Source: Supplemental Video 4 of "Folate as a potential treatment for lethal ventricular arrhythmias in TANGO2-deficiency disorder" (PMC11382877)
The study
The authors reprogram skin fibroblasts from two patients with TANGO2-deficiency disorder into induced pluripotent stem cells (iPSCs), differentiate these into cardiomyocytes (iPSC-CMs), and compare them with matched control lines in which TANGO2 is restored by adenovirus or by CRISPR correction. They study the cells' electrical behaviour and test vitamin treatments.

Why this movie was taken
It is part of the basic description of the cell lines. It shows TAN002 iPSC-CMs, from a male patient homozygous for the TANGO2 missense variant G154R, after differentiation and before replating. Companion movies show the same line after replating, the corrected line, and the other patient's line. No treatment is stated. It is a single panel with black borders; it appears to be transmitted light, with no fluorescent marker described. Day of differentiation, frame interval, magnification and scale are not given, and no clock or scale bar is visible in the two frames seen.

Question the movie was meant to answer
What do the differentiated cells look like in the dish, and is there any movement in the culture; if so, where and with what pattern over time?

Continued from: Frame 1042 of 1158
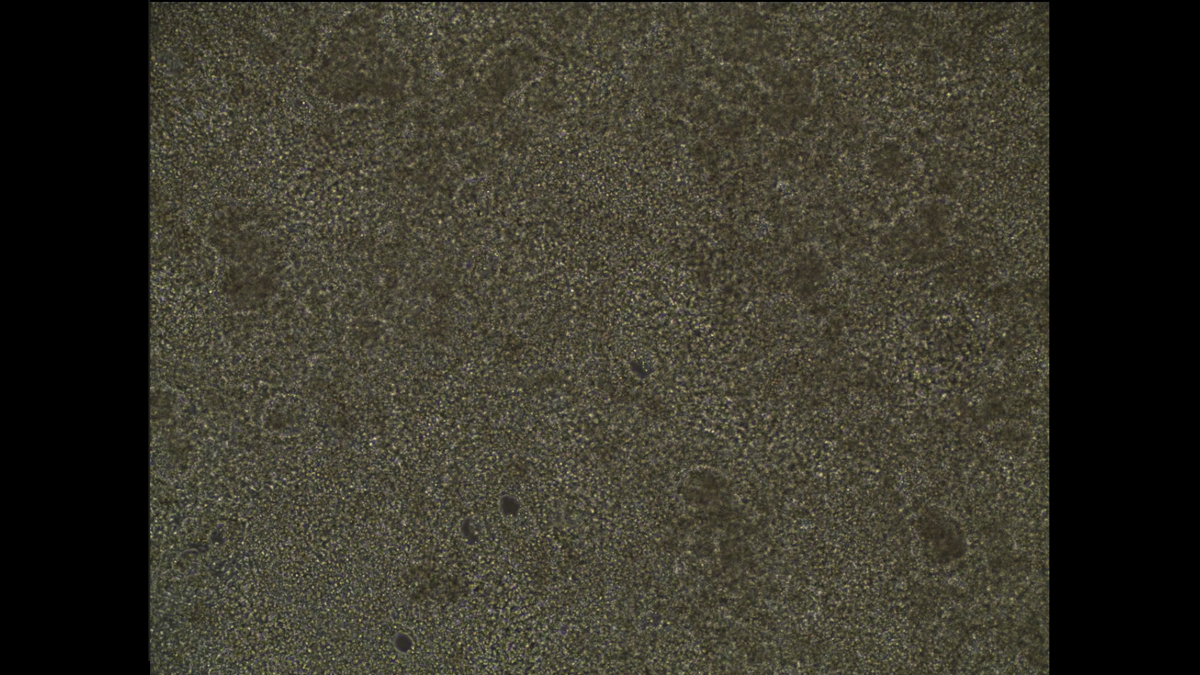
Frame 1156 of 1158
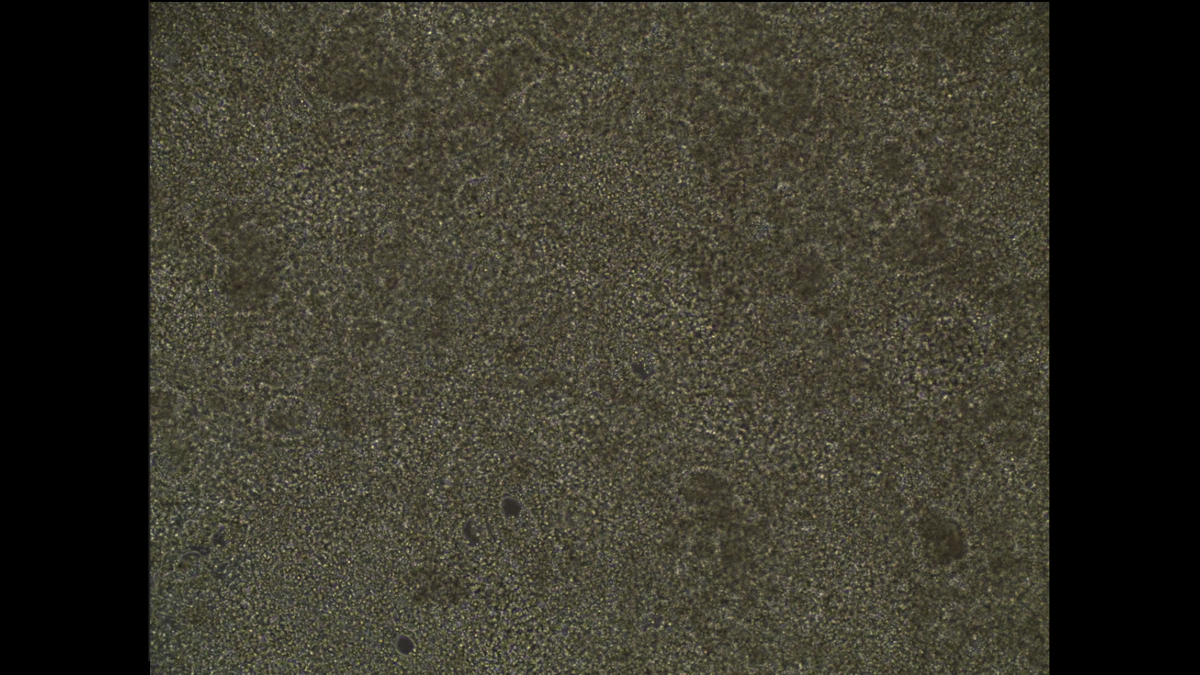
The sheet is still beating as the movie ends, but the even, fast rhythm has been interrupted. After the last contraction faded, the layer rested until the lower right shortened again near frame 1063, about 60 frames after its previous start. The next beat began there near 1105, after about 42. Both swept to the upper left in roughly 36 frames, so the rhythm changed without a change of direction.

The openings follow each wave. They are drawn 3–5 pixels toward the lower right at 1071 and again at 1113, flip up and outward at about 1085 and 1127, and then ease back, reaching rest by 1155. The quick flip marks the wave passing, while the slower return is relaxation as calcium is cleared. The lower-middle cluster moves with them and the tissue at the far-right cluster shortens first.

One long interval could be a late firing of the lower-right source or a beat that failed to reach this field; the movie cannot tell. These G154R cells end as they have been since mid-movie: a coupled layer, visibly undamaged, driven from the lower right.

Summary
These G154R iPSC-CMs form a dense sheet that contracts throughout the movie, and each contraction travels across it as a wave. The opening frames catch one leaving on the right. Until about frame 430 most waves run from lower left, over the top, to the right. Waves from both sides then meet near 453, the sheet rests at about 481–503, and every later wave sweeps from lower right to upper left. Spontaneous depolarisation, calcium release and cross-bridge pull probably underlie this, but voltage and calcium are not imaged, so that mechanism comes from other work.

The left side contracts 23 times. Intervals there are about 65–70 frames at first, then 34–62; after a pause of about 85–95 they are about 50, shorten to about 36–40 from roughly 720 to 1030, and end with one of about 60 and one of about 42. The layer survives without visible tearing.

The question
The movie answers this well for movement. The dish holds a nearly continuous, grainy layer with thicker clusters and a few probable openings; individual cells and sarcomeres are not resolved. Movement reaches the whole view, including the far-right cluster, with shifts up to about 5 pixels and local shortening of a few per cent in area. An opening is drawn toward an approaching wave, flips as it passes and then relaxes, which explains why the quick jump was inward near 411 but outward later. The picture refreshes only about every seven frames, so speeds are coarse. Without a frame interval or scale, neither beats per minute nor conduction velocity can be given, and the true starting points lie at or beyond the edge of the view.

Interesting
In the first beats the contraction seems nearly to circle: lower left, top, right, then weakly back along the bottom. This could be re-entry, seen in other cardiac cell layers (PMC4452796, PMC9239678), or a repeating source at the lower left. I am confident of the order within the view, not of the circuit. Voltage mapping of the whole well would decide.

The direction of travel reverses between about 405 and 510. The lower right contracts earlier relative to the left wave, beat by beat, before taking over, which fits competition between two sources, or a collision that broke a circulating impulse. I am sure of the reversal, but not of the cause. Pacing from each side with voltage imaging would test it.

The rhythm quickens and then lengthens again. In the companion movie of the corrected line, beats are more even, mostly 48–60 frames apart. That is one dish each, possibly at different temperature, density or file timing, so it cannot be credited to TANGO2. Repeated recordings of both lines under fixed conditions are needed.

